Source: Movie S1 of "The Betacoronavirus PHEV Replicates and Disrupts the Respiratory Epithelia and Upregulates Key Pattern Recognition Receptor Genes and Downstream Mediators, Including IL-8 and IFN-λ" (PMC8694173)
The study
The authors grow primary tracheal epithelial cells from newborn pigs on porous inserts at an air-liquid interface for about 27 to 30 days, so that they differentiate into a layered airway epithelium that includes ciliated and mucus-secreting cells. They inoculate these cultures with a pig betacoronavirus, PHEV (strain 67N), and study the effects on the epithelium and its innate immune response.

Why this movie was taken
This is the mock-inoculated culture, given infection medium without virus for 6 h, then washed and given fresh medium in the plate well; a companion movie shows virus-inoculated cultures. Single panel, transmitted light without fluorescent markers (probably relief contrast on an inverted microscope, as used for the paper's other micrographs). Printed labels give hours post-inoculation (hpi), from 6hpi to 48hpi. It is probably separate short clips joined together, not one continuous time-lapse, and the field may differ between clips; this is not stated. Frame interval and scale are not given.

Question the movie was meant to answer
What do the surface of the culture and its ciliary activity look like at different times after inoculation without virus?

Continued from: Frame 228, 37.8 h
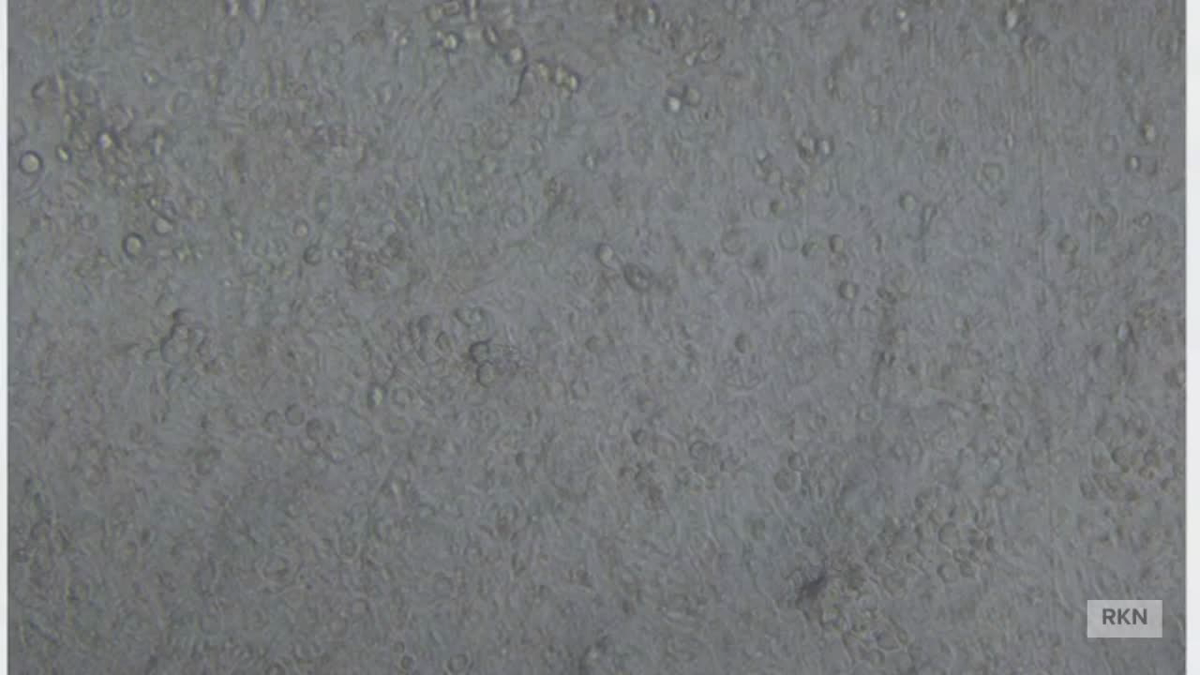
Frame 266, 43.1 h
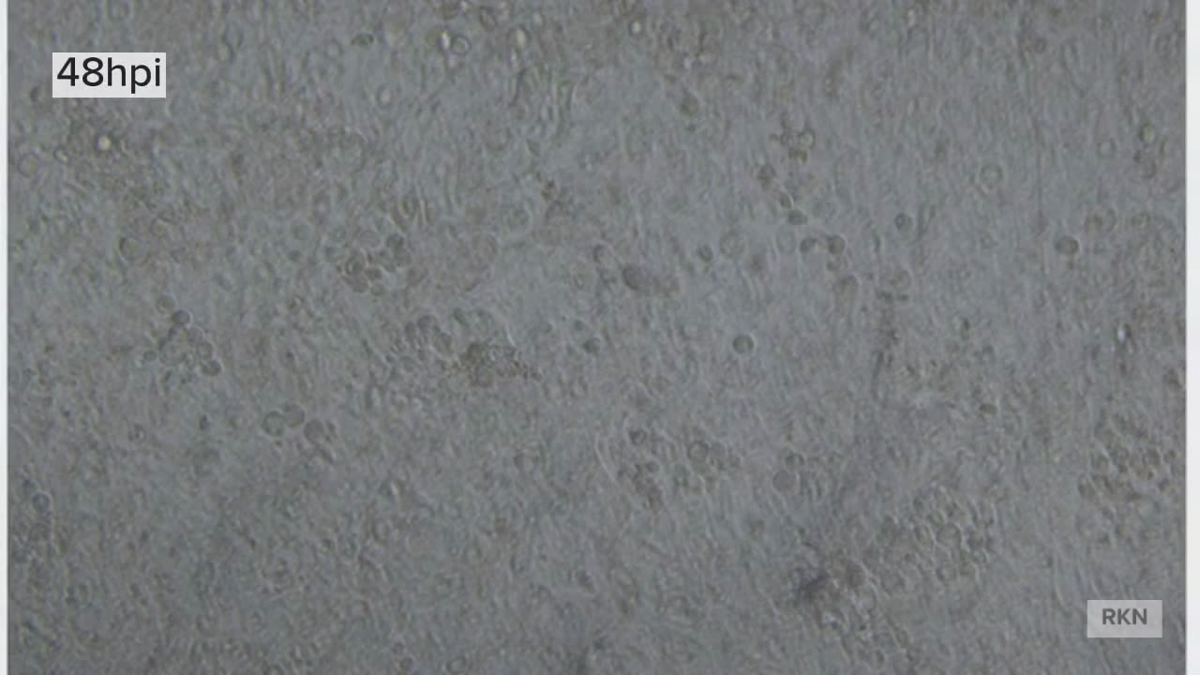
The epithelium can now be dated to 48 hpi, about 42 h after the mock medium was removed, because the label appears over the same cells. The sheet stays continuous and no gap opens, but it is turning some of the loose cells on its surface. In a small group about four cells across, cells on one side move by roughly two thirds of a cell's width while those on the opposite side move the other way, so the whole group circles counterclockwise as viewed. A chain of bright cells farther off also swings by about a cell's width. Single cells and a cobblestone cluster close to the circling group stay fixed.

Rotation of one group beside fixed neighbours cannot be drift or focus, so cilia beating in a ring beneath it are the likely drive. Cells that stay put are probably held by mucus or neighbours, or sit where beating is weak or absent.

Elsewhere, several cobblestone groups resolve into distinct round cells while bright single cells lose their rims, an opposite, gradual change that fits a focus shift through cells at different heights. One dark clump now looks like a granular aggregate, which fits shed cells or debris held in mucus. The strokes themselves remain unresolved.

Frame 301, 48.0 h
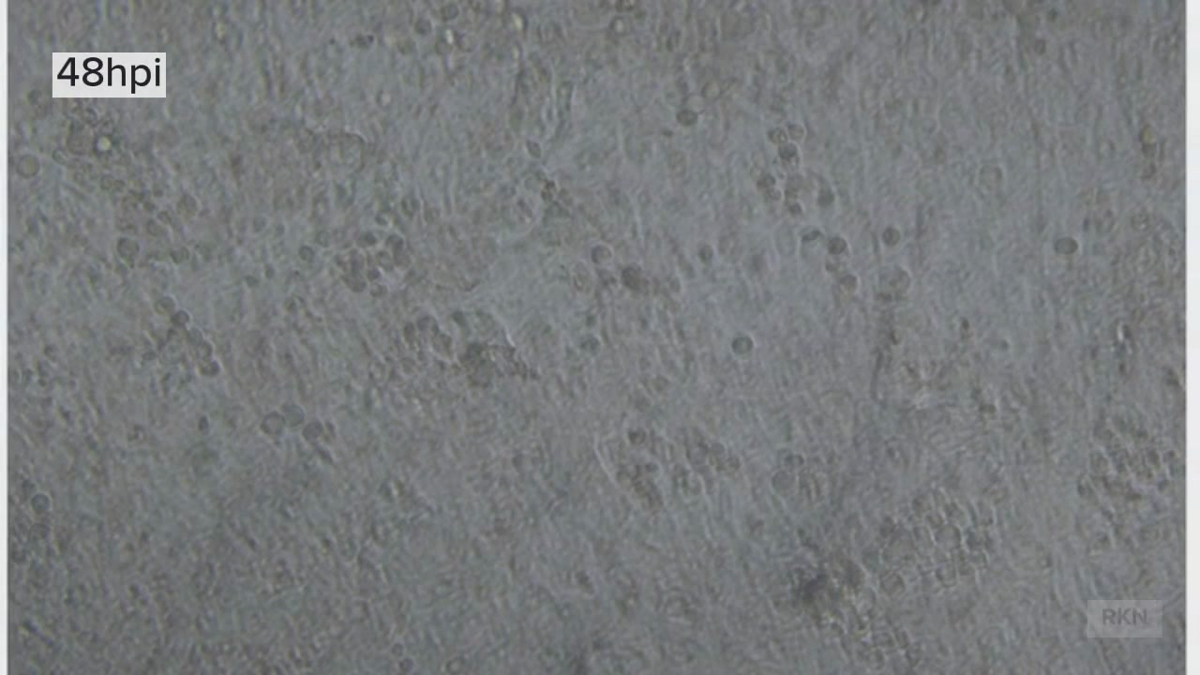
The epithelium at 48 hpi remains continuous, with no new gap or retracting edge, and goes on turning its loose cells. The small group keeps circling counterclockwise as viewed: the cell on its outer side travels more than a cell's width along the arc, while cells opposite edge the other way and the centre stays in place. A single cell just outside the group shifts by most of a cell's width, and a nearby cell with a small body beneath it swings, apparently in the opposite sense. The large cobblestone clusters and the single cells between these groups keep still.

The group kept one direction throughout this recording, as the groups at 36 hpi did, which fits continuously beating cilia better than a passing disturbance. Cells circle without leaving, so the activity stirs locally and is not seen clearing the surface.

A smooth area beside the granular aggregate gains a crisper margin, but it was already present, so a mucus film or surface fold coming into focus is more likely than the sheet opening.

Across the patches, rounded cells and aggregates occur without virus while the sheet looks intact and, from 24 hpi onward, moves some loose cells. That is the baseline for the infected culture.

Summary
The pig airway epithelium forms a barrier of joined cells. Its basal cells renew it, its secretory cells supply mucus, and ciliated cells normally move that mucus by dynein-driven beating. The movie samples this system without virus in what are almost certainly four different patches.

At 6 hpi the sheet is continuous and its rounded cells hold their places, while a few small spots jitter. At 24 hpi (frames from about 16.8 to 27.1 h) rounded cells heap along one side, and a clump beside the heap turns steadily until about 20.6 h and then nearly stops. At 36 hpi (27.3 to 37.6 h) rounded cells crowd along what is probably the insert's rim, and several groups a few cells across keep turning in place, in both senses. At 48 hpi (37.8 to 48.0 h) the sheet still shows no evident gap, and at least one small group circles throughout while clusters nearby stay fixed. Focus changes overlie this but do not explain it. The rounded cells are probably shed cells, some held by mucus or neighbours and some free to turn.

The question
For the surface, the answer is fairly clear within the patches shown: the mock culture keeps a continuous sheet at 6, 24, 36 and 48 hpi while carrying rounded cells, heaps and aggregates (frames at 6.0, 16.8, 27.3 and 48.0 h). Differences among these patches cannot be read as a time course, because patch, focus and lighting change.

For ciliary activity, the movie gives good indirect evidence that cilia are still working at 36 and 48 hpi: loose cells circle persistently over small areas, in opposite senses in neighbouring groups, beside cells that do not move (27.3 to 48.0 h). At 24 hpi the evidence is a turn that ends (16.8 to 20.6 h), and at 6 hpi only local jitter. Individual cilia, strokes and beat rate are not resolved, and stillness elsewhere does not show that beating stopped.

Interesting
1. Groups a few cells across turn in place at 36 and 48 hpi. In human bronchial cultures, cilia organise into circular domains from a few ciliated cells upward, with both directions in one culture (PMC5799192); the same may hold in these pig cultures. Confidence is high for the turning and moderate for the cause. High-speed video of the cilia beneath such groups, with tracer beads, before and after reversibly stopping cilia, would test it.

2. Cells circle without being carried off, and some beside them do not move at all. Local stirring without long-range alignment, or sticky mucus tethers, could explain this. Confidence is high for the contrast and low for its cause. Mapping bead flow over whole inserts before and after mucus removal would separate the two. The same maps could test whether flow, washing or the meniscus builds the band along the rim.

3. Rounded cells and aggregates occur in every patch without virus, consistent with ordinary turnover or handling stress, although some may be bulging secretory cells. Confidence is high that they are present and moderate that many are shed, since some move freely. Viability dye, cleaved caspase-3, MUC5AC and junction staining, with optical sections, would identify them; resistance measurements would test whether the barrier stays sealed.

